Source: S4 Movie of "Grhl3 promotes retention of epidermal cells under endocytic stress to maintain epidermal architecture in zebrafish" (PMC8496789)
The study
The authors use live imaging, knockdown and mutants in zebrafish embryos to ask what becomes of cells of the periderm (the outer layer of the two-layered embryonic epidermis) that round up when the motor protein Myosin Vb is missing, and whether the transcription factor Grhl3 matters for this.

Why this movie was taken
It follows the head periderm of a living embryo injected with a myoVb morpholino, at about 36-38 hours post fertilization, for comparison with other knockdown conditions. The marker is most likely lynEGFP (cldnB:lynEGFP line, used for the paper's live imaging), shown in greyscale; it labels cell borders and internal membrane compartments. Single cropped view, maximum intensity projection. The red arrow is the authors' and marks an event of interest. The printed clock runs from 00:00 to about 153:35 (apparently min:s), about 97 s per frame; the caption says 67 s, so the interval is uncertain. Scale bar 20 µm.

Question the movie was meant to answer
How do the marked cell and its neighbours change in shape and position over time, and do they stay in the layer?

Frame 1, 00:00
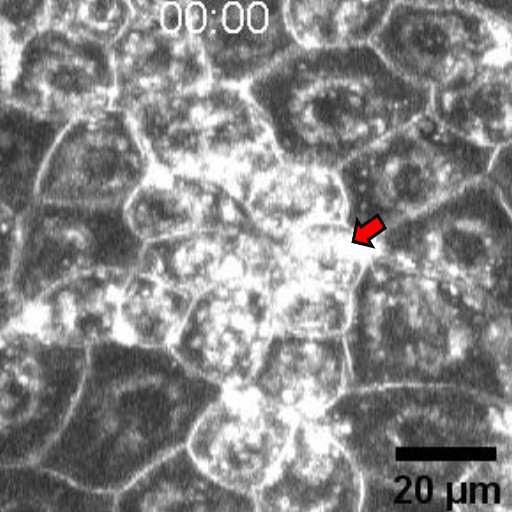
The periderm is the flat outer sheet of the embryo's two-layered epidermis, sealed by junctions between polygonal cells and resting on basal keratinocytes. Myosin Vb is an actin-based motor that carries recycling-endosome cargo to the cell surface. Other work indicates that losing it lets internalisation outrun delivery, so endosomes and lysosomes accumulate from about 24 hpf, cells lose surface area, and some head cells round up and bulge out of the sheet [PMC4169241]. Rounded cells could then be extruded, pushed out of the sheet by their neighbours, or could stay in the layer. This movie follows one such group after myoVb knockdown, with Grhl3 presumably the factor varied in the comparison conditions.

The sheet is already strikingly uneven. Broad cells with thin, fairly straight borders, most with a ring of internal membrane around a dark nucleus, surround a cluster of much smaller, rounder cells. One broad cell beside the arrowed cell lacks a clear nucleus. The cluster cells are packed with lynEGFP-positive membrane (the probable marker), consistent with trapped vesicles, though a thicker cell also adds signal in a projection. The arrowed cell is among the most compact and brightest, so it has probably rounded before filming began. It still lies wedged among neighbours with no visible gap around it, but a projection cannot show whether it bulges above the sheet.

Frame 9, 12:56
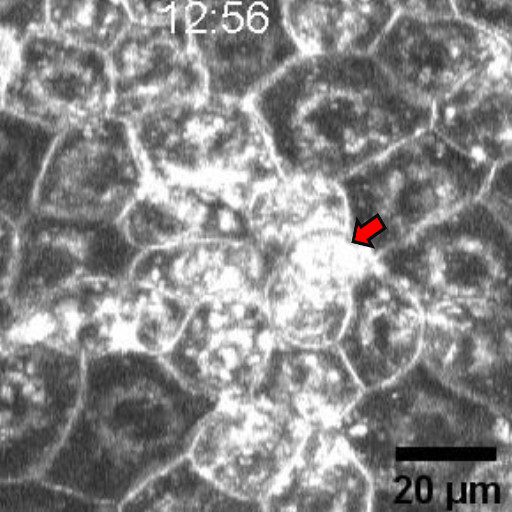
The clearest event is a division: the broad peridermal cell beside the arrowed one completes cytokinesis within the sheet. It was probably already in mitosis at the start, when its centre lacked the clear dark nucleus of the other broad cells. By 03:14 its border farther from the arrowed cell kinks inward. The furrow deepens mainly from that side over the next minutes, presumably drawn in by an actomyosin ring, and by 12:56 a continuous curved membrane separates two daughters. The daughter touching the cluster is small and rounded, with a dark nucleus visible again. Its compact shape may therefore come from division rather than Myosin Vb loss. Furrow closure also shows that these cells can still build a dividing membrane after the knockdown.

The arrowed cell stays wedged in place but looks more compact and more uniformly bright, its outline partly merging with the rounded cell beside it. It may be thickening or beginning to overlap that neighbour in depth, but nothing shows it leaving the layer.

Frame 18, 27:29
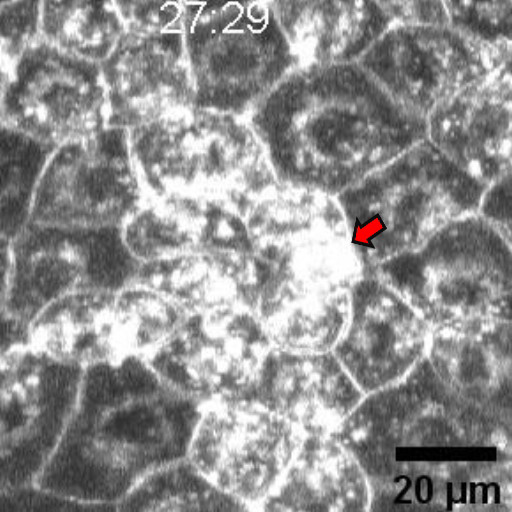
The arrowed cell continues to condense without leaving the sheet. Its lynEGFP signal is now a nearly uniform, rounder mass, and the bright tip that reached toward the meeting point of the neighbours beyond it has drawn back. The cell is probably losing contact area there while becoming thicker, with membrane packed into less space, although saturation hides its internal structure. It also obscures part of the rounded cells on either side, consistent with overlap in depth. The process is gradual, with no sudden expulsion.

The daughter beside the cluster behaves differently. Its rounded outline becomes more angular, with straighter borders meeting at a bright vertex shared with its neighbours. This is expected when a cell leaves mitosis, lowers cortical tension and re-establishes tension-bearing junctions, and it supports the earlier suggestion that its compactness came from division. Most vesicle-filled cells in the cluster remain rounded and in place, so their shape looks more persistent.

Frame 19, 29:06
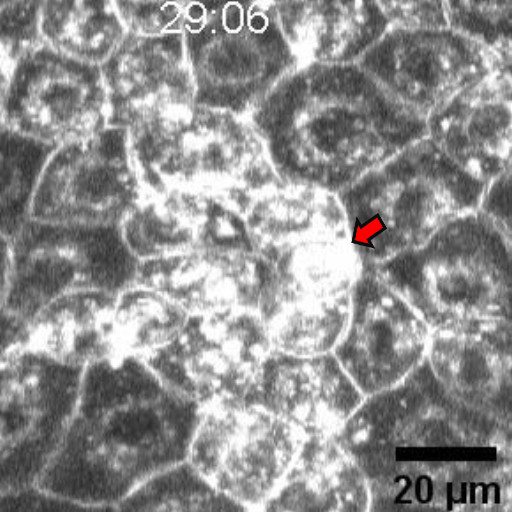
The arrowed cell holds its position and rounded shape over these 97 seconds, with no sign of expulsion or of neighbours closing beneath it. Its round outline is easier to separate from the rounded cell next to it on the arrow side, and faint texture shows within its lynEGFP-rich mass. The same boundary could already be traced at 25:52, and the sheet elsewhere looks almost unchanged. A slight blur at 27:29 is therefore likelier than a new junction or a release of membrane. The earlier impression that the two cells were merging or overlapping was probably at least partly blur and saturation.

The large membrane bodies in the cluster also stay put, including the angular one surrounded by dark cytoplasm. That persistence suggests bulky, slow-moving compartments, consistent with cargo stalled without Myosin Vb, although small carriers could move unseen between frames.

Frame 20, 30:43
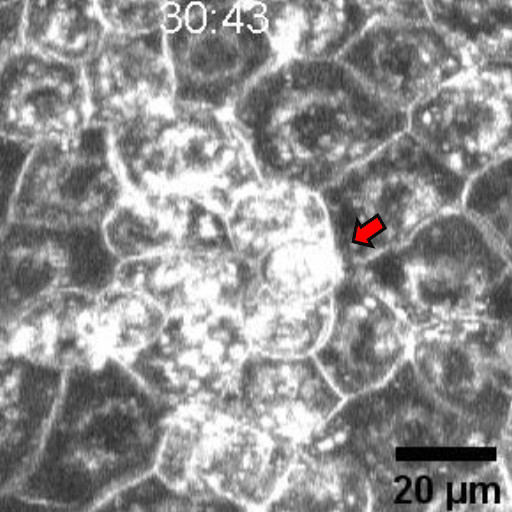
The arrowed cell stays in the periderm, and its offset from the arrow tip is not extrusion. Its rounded neighbours and most of the surrounding flat cells shift the same way by a similar distance, so the embryo has probably twitched or drifted. Cells at the lower edge move differently, and one seems to gain a second border; motion during the stack could double it, so I would not read it as a new division.

Relative to its neighbours, the arrowed cell remains a compact, lynEGFP-rich mass. A thin membrane arc and a narrow dark crescent now show more clearly on its inner side. They may mark its limiting membrane and a strip of membrane-poor cytoplasm, or an overlapping neighbour. The rounded cells on either side keep their own borders and positions, supporting the previous note's view that the cells had not merged. The vesicle-filled cells also keep their large membrane bodies, so their trafficking defect shows no sign of resolving.

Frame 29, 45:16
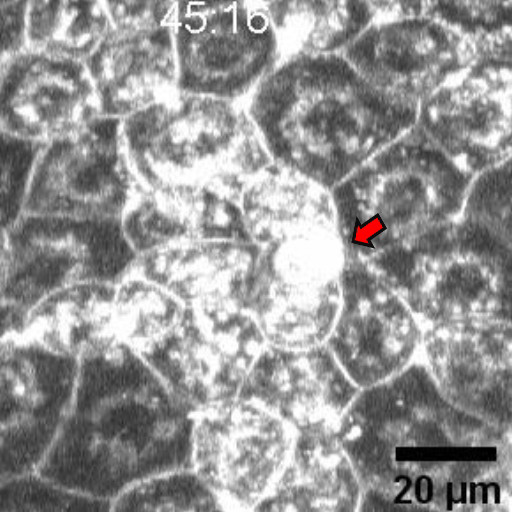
The arrowed cell rounds further, from an irregular lynEGFP-rich mass into a nearly smooth sphere about 13 µm wide. The change builds gradually, mostly between about 35 and 40 minutes, and its signal saturates while its neighbours stay about as bright. The cell is therefore probably thickening and packing more membrane into each point of the projection, perhaps as cortical tension rises and its grip on neighbours weakens. It now covers the near edges of the rounded cells on either side, which strengthens the earlier suggestion of overlap in depth. Bulging above the sheet would be a plausible early step of extrusion, but neighbours have not closed over its place. No blebs or fragments point to apoptosis, though saturation could hide internal damage.

The other vesicle-filled cells hold their positions, and the large angular membrane body persists, so their defect remains stable. The cell with an apparent second border shows a single compact outline again, confirming that doubling was not a division.

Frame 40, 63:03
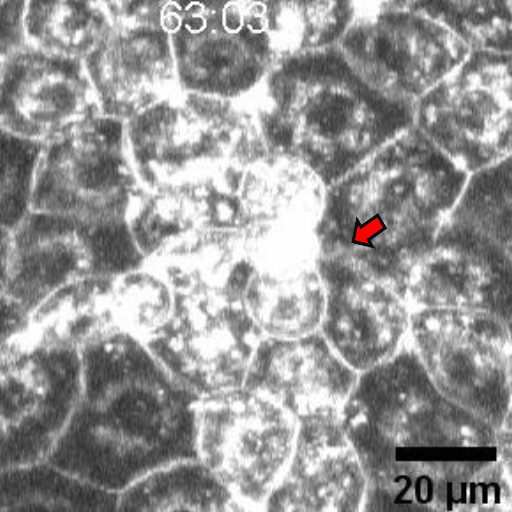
The arrowed cell stays in the periderm but loses its spherical shape. From about 51 to 55 minutes its smooth outline gives way to an irregular, saturated mass that reaches over the rounded neighbour beyond it and toward the cluster's interior. It also shifts a few micrometres inward, more than the flat cells beside it. The cell may be relaxing, spreading, or being pushed across its neighbours, and the last would fit displacement from its place better than recovery. Saturation hides the boundaries, so these cannot be told apart.

As it moves, the rounded cell on its other side emerges with a nearly complete outline and a ring of internal membrane, confirming that the two remained separate. A small membrane-poor patch also becomes distinct at their inner edge, either exposed cytoplasm or a narrow gap.

Flat cells on several sides edge toward the cluster. Over the last eight minutes the surrounding sheet shortens by about 4% along one axis and 1% along the other, suggesting local contraction, although embryo rotation could contribute. No neighbour has closed over the arrowed cell's place.

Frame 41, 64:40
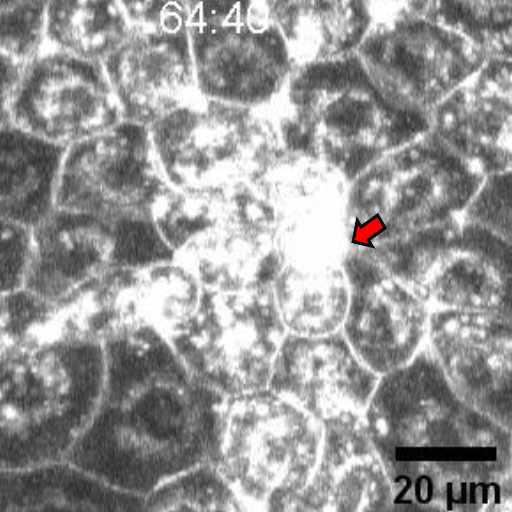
The arrowed cell remains in the periderm, and its jump of about 5 µm back toward the arrow is mostly movement of the embryo. Its rounded neighbours and the flat cells move the same way by roughly 4-5 µm, so this is not migration or expulsion.

Relative to the cluster, its lynEGFP-rich mass now merges with signal over the rounded neighbour beyond it, whose inner border was distinct 97 seconds ago. The arrowed cell may be overlapping that neighbour more in depth, or the tissue may have tilted; motion during the stack and saturation make true spreading or fusion impossible to judge. The neighbour on its other side keeps its rounded outline, and the membrane-poor patch persists between them without widening, which argues against detachment there.

Flat cells on the two sides shift by slightly different amounts, so the contraction suggested at 63:03 may partly have been embryo movement.

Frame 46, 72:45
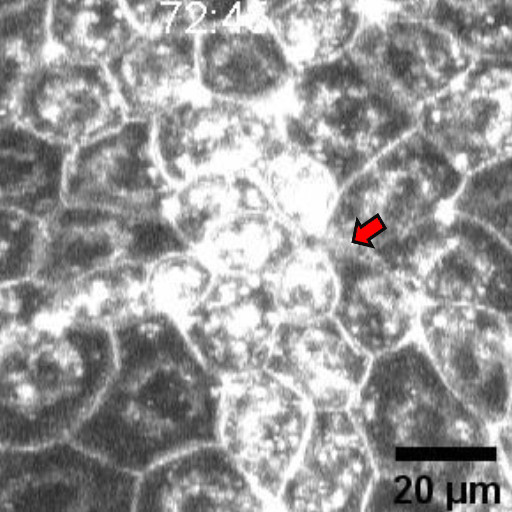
The arrowed cell loses its place in the periderm here, the first strong evidence of extrusion. Between 64:40 and 66:17 its saturated lynEGFP mass disappears from the site. A bright strip beside the arrow lingers briefly, then fades by about 68-69 minutes. The saturated patch spanning the site and the neighbour beyond it shrinks from about 250 to 100 µm². The part that remains lies over that neighbour, which stays brighter than before the loss. Shedding from the surface is the likeliest reading, but the projection does not show the exit, and some or all of the remnant could be the cell pushed over its neighbour.

The site closes without a lasting hole. A small membrane-poor patch appears where the cell sat and shrinks by 72:45, as the two rounded neighbours come within a few micrometres of each other. A third, cluster-side neighbour gains a nearly complete rounded outline, with a membrane-poor rim at the end facing the site. The surrounding sheet draws in from several sides: its area falls by about 11% in eight minutes, nearly equally along both axes. Such an even inward pull fits contractile or elastic closure better than tilt. The persistent patch noted at 64:40 was therefore poor evidence against detachment. Other vesicle-filled cells remain in the layer, so rounding does not immediately mean loss.

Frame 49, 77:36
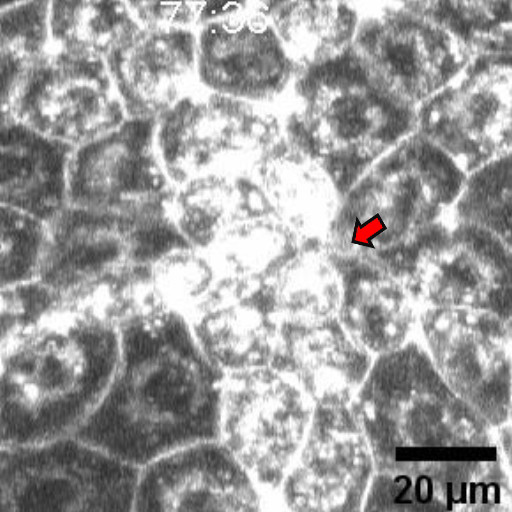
The periderm stays sealed where the arrowed cell was lost. Over nearly five minutes no lynEGFP-rich mass returns there, so a brief shift in focus is less likely to explain its disappearance and extrusion remains the better reading. The two rounded neighbours still face each other across a membrane-poor patch only a few micrometres wide, which neither opens nor clearly vanishes. Most of the closure was therefore complete by 72:45, and the patch may be cytoplasm or a small depression instead of a breach.

The remaining vesicle-filled cells stay in the cluster, and none begins an obvious exit. Their membrane looks brighter and their outlines less crisp, but borders soften in several cells at once, so a change in focus or projection is likelier than sudden swelling.

In the broad flat cell beside the cluster, a small arc of membrane becomes a group of separate puncta. This suggests that some internal compartments still rearrange within minutes after the knockdown, though their identity is unknown.

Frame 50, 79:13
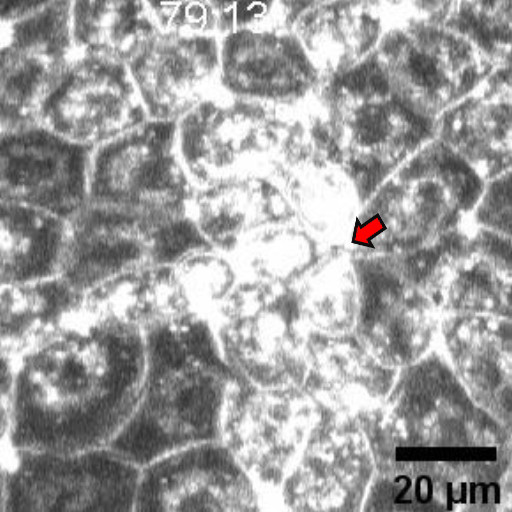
The closed site stays closed, and the bright material now beside the arrow is not the lost cell returning. The rounded neighbours and most surrounding flat cells shift together by about 4-5 µm, carrying the neighbour beyond the site toward the arrow tip. Cells at the lower edge barely move, as at 30:43, so the embryo probably twitched while the stack was being collected. This is not migration.

Relative to the cluster, the membrane-poor patch between the two rounded neighbours narrows to a thin dark slit. The neighbour on the arrow's other side looks less round and tapers to a point there, where a border between the broad flat cells also becomes visible. The neighbours may be drawing together into a shared vertex, as expected when tension reseals a sheet after cell loss. Several outlines sharpen at once, however, so a changed focus or tilt could produce much of this.

The remaining vesicle-filled cells keep their places and dense lynEGFP membrane, with no second exit.

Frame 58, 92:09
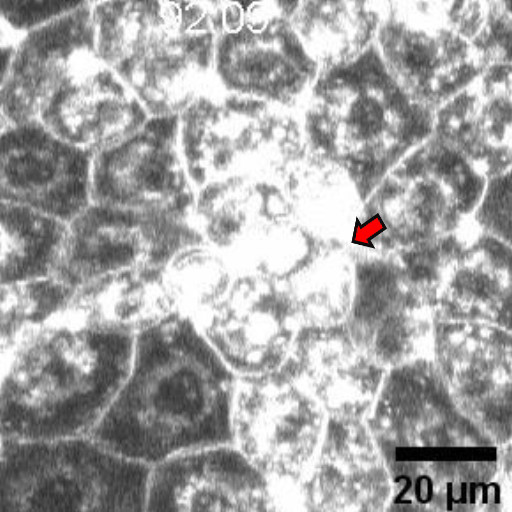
No second cell leaves the periderm during these 13 minutes, but membrane builds up at several places. The two rounded neighbours stay closely apposed at the extrusion site, with only a small membrane-poor patch between them. The arrow-side neighbour is broad there again rather than tapered, so the shared vertex suggested at 79:13 was probably a product of the twitch and not lasting junction remodelling.

The neighbour beyond the site becomes a smooth, saturated dome by 90-92 minutes, and the cluster-side neighbour also turns almost uniformly saturated behind its membrane-poor rim. Both may be thickening and packing membrane as the arrowed cell did before its loss, but this does not predict extrusion, and altered focus or tissue tilt could contribute.

Away from the site, lynEGFP collects where flat cells meet. One patch at a vertex on the arrow's side grows from about 10 to 18 µm², and another on the opposite side of the cluster grows from about 6 to 29 µm², while the darkest flat cytoplasm barely brightens. In other myoVb morphants, bursts of basolateral endocytosis after 33 hpf swallow membrane between adjoining cells [PMC4169241]. These patches resemble that process, although folded membrane or a compacted cell could look alike.

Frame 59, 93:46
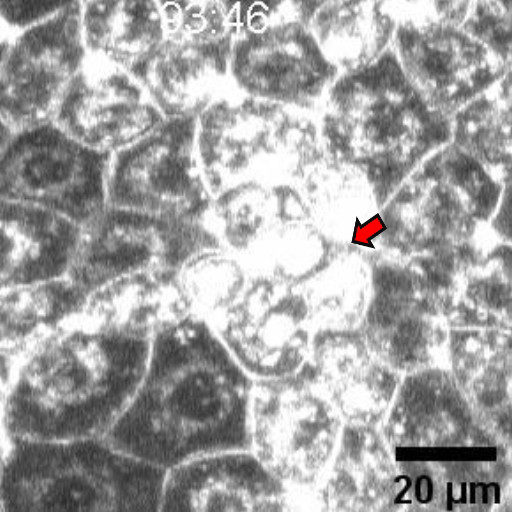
The periderm stays intact over these 97 seconds, and no second cell leaves. Nearly all cells, including those at the lower edge that lagged in earlier twitches, shift together by about 3-4 µm, so the embryo has moved and the cells have not migrated. The arrow now points almost at the closed site, where the two rounded neighbours keep their spacing across a narrow, membrane-poor strip that has not reopened.

The neighbour beyond the site regains texture along its inner side, while its centre remains saturated. The smooth dome described at 92:09 was therefore probably partly a focus effect, which weakens the case that this cell was thickening toward extrusion. Membrane bodies and outlines also sharpen in adjacent vesicle-filled cells, while the nucleus of a nearby flat cell becomes less distinct, as a changed focal depth or tilt would produce. The vesicle-filled cells keep their dense lynEGFP membrane, so their phenotype persists.

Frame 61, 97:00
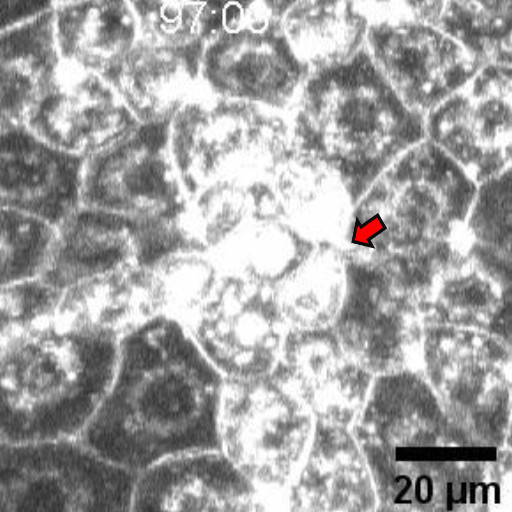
The periderm loses no further cell, while the two rounded neighbours draw closer across the extrusion site. By 95:23 the arrow-side neighbour already reaches toward the other. By 97:00 it tapers to a point there, and most of the membrane-poor strip has become a thin bright seam. The small dark wedge left on the cluster's interior side lies inside the border of the third, cluster-side neighbour, so it is more likely that cell's membrane-poor rim than a gap. The three cells may be meeting at a shared vertex as junctional tension completes the seal. A similar taper at 79:13 came with a twitch and reversed, so this could be a projection effect too.

Almost all of the sideways movement happens after 95:23. Rounded cells, flat cells and those at the lower edge shift together by about 5-6 µm, so the embryo has moved again and the arrow no longer marks the same tissue.

Perinuclear membrane rings clear in several flat cells, while the dark cytoplasm around the large angular membrane body fades. A changed focal depth explains this better than trafficking recovery, because the vesicle-filled cells remain densely loaded with lynEGFP membrane.

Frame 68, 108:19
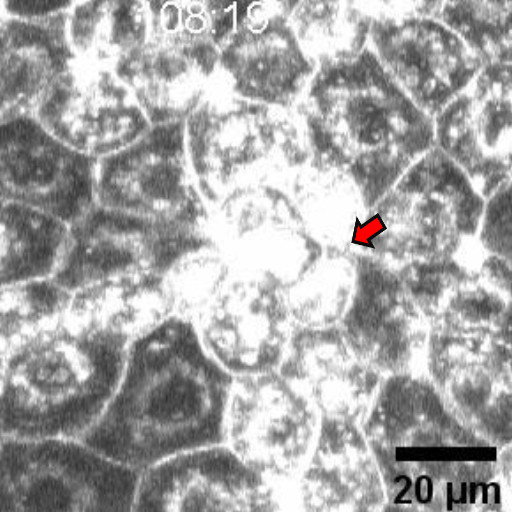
No second cell leaves the periderm through these 11 minutes, and the closed site holds. The arrow-side rounded neighbour loses its pointed taper and is round again, so the junctional pull suggested at 97:00 was probably mostly projection. Its close apposition to the other neighbour nonetheless persists as a thin seam, with the cluster-side cell's dark rim still filling the wedge between them. The closure looks stable.

Within the cluster, a small rounded cell becomes outlined by a long membrane arc and a dark crescent, while the membrane-poor pocket around the small angular body beside it shrinks by about half. The cell may be sliding or thickening over that pocket, or a tilt may be exposing its edge.

The neighbour beyond the site is smoothly saturated once more. Its repeated changes in texture fit shifting focus better than progress toward extrusion. The patches of lynEGFP at two flat-cell vertices keep growing, to about 30 and 50 µm², so membrane is still collecting at these junctions and the trafficking defect has not resolved. Surrounding flat cells drift about 1-4 µm but keep the same contacts, with no sign of neighbour exchange.

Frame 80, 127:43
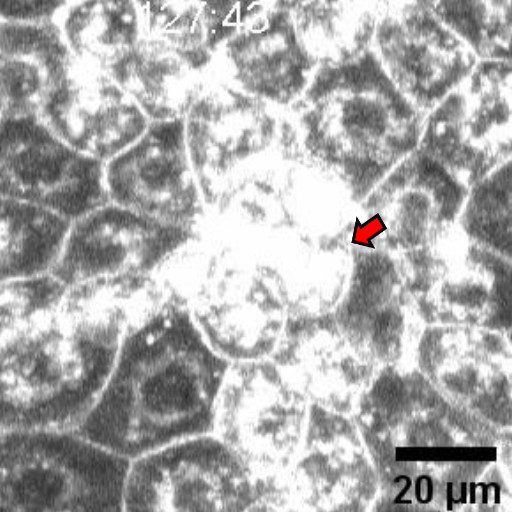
The vesicle-filled cells keep packing membrane and merging in outline, and no further cell leaves. The dark crescent beside the small rounded cell and the cluster-side cell's dark rim thin and are nearly gone by the end. Over the same time the arrow-side neighbour's lynEGFP signal saturates and the borders between these cells are lost. They may be packing tighter and thicker, but saturation could also hide a surviving gap, and nothing demonstrates fusion. A small membrane-poor patch persists between the two rounded neighbours without widening, so the seal appears to hold.

Any contraction of the surrounding sheet is weak. Flat cells on the arrow's side move toward the cluster by about 2-3 µm, while those opposite move by 1 µm or less. Those below move up by 2 µm, but the cluster moves with them. The sheet's area falls by about 4%, mostly along one axis and after 118 minutes, far less than the even 11% at the time of the loss. A slow tilt of the curved head could account for it.

The lynEGFP patches at flat-cell vertices spread further and begin to merge with bright membrane in adjoining cells. The flat cell beside the arrow shows a clearer perinuclear membrane ring, probably from a shifted focal depth.

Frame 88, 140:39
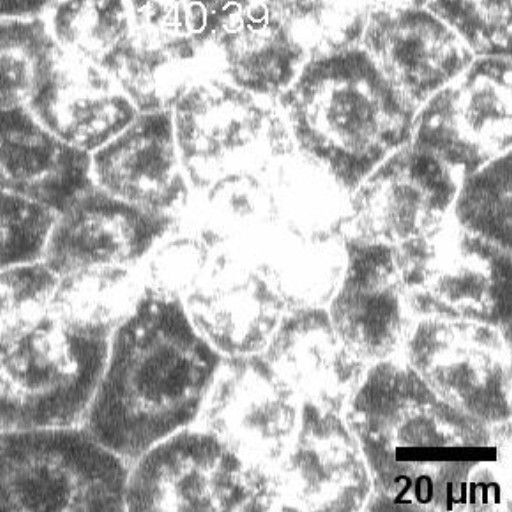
The closed site holds, and no second cell leaves. The two rounded neighbours still flank a tiny membrane-poor patch there, and the authors' arrow is gone by 139:02, probably because their marked event is over.

The slight contraction seen by 127:43 does not continue. Flat cells on the cluster's interior side move away by nearly 3 µm, partly in a step after 135:48, while those on the opposite side shift the same way by only about 1-2 µm. The sheet's area recovers by about 2% after 135:48. Embryo drift and tilt therefore explain much of the earlier inward movement, with perhaps some elastic relaxation.

The cluster and the vertex patches brighten sharply, but now even the darkest flat cytoplasm brightens too. This late rise is therefore probably partly an overall signal change and is weak evidence for extra membrane.

At the cluster's inner edge, a vesicle-filled cell previously seen as a partial arc gradually gains a nearly complete round outline, about 11 µm wide. It may be rounding up, or a changed focal depth may be exposing an already rounded cell, since other outlines sharpen too. Flat cells keep their contacts, and the cluster's dense lynEGFP membrane shows no trafficking recovery.

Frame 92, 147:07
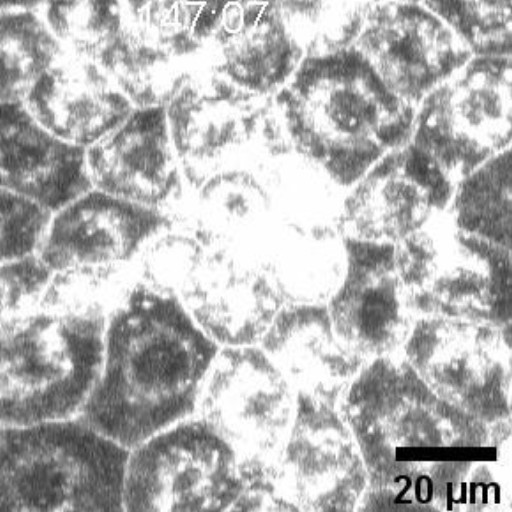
The periderm stays sealed, and no further cell leaves. The two rounded neighbours remain closely apposed at the extrusion site, with only small membrane-poor marks between their saturated lynEGFP signals.

The large vesicle-filled cell beside them changes shape at its edge with the flat sheet. Its curved border flattens over about five minutes into a straighter edge with distinct corners, and moves 2 µm toward the cluster's interior. Flat cells beyond it shift the same way by about 2 µm, while those across the cluster barely move. Junctional tension may be straightening this contact as the sheet settles, but a graded tilt of the head could produce the same pattern, and adjacent borders sharpen too.

Inside the cluster, the membrane-poor arc around a small rounded cell widens from roughly 10 to 13 µm. The cell may be spreading slightly, though a shifted focal depth could expose a broader section. Dense lynEGFP membrane persists, with no sign of trafficking recovery.

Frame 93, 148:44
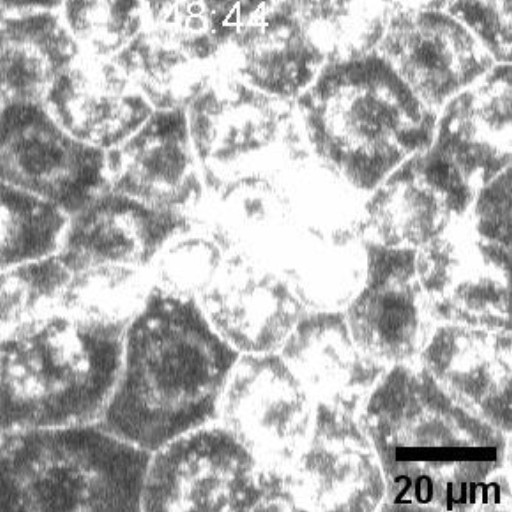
The periderm stays sealed and no second cell leaves. Rounded, flat and lower-edge cells all shift the same way by about 4 µm within 97 seconds, so the embryo has twitched again and the cells have not migrated. At the extrusion site the two small membrane-poor marks keep their spacing between the rounded neighbours, so the closure withstands the movement without reopening.

The large vesicle-filled cell keeps its flattened, cornered edge against the flat sheet. That persistence modestly favours a real change in its contact over the passing tilt considered at 147:07.

A small rounded cell at the cluster's far end now shows a thin inner membrane arc and a dark crescent. In a nearby broad flat cell, diffuse perinuclear membrane resolves into separate round bodies, perhaps vesicles or endosomes. Both appear with the twitch, so a new focal depth is likelier than rapid membrane remodelling. The cluster's dense lynEGFP load still shows no trafficking recovery.

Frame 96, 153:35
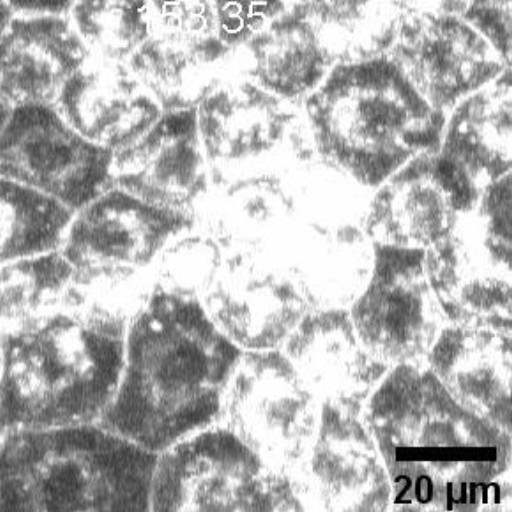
The periderm ends the movie with no visible gap and no second extrusion in these last five minutes. The two rounded neighbours still bound the site where the arrowed cell was lost. The small membrane-poor patch between them becomes clearer and grows from about 3 to 4 µm, but it stays enclosed by lynEGFP-rich membrane. Slight relaxation of their contact or a changed focal depth could explain this; reopening is unlikely.

Most flat cells drift together by about 1-2 µm and keep their contacts. Beside the cluster, one flat cell's diffuse interior gradually resolves into a nucleus ringed by membrane, while the perinuclear ring in another fades, so the plane of view has probably shifted.

Over the whole recording, one rounded cell probably left and the sheet drew in around its place. The other vesicle-filled cells stayed, while lynEGFP built up in them and at flat-cell vertices. Rounding after Myosin Vb knockdown therefore does not guarantee rapid extrusion. This movie alone cannot show whether Grhl3 influences that choice.

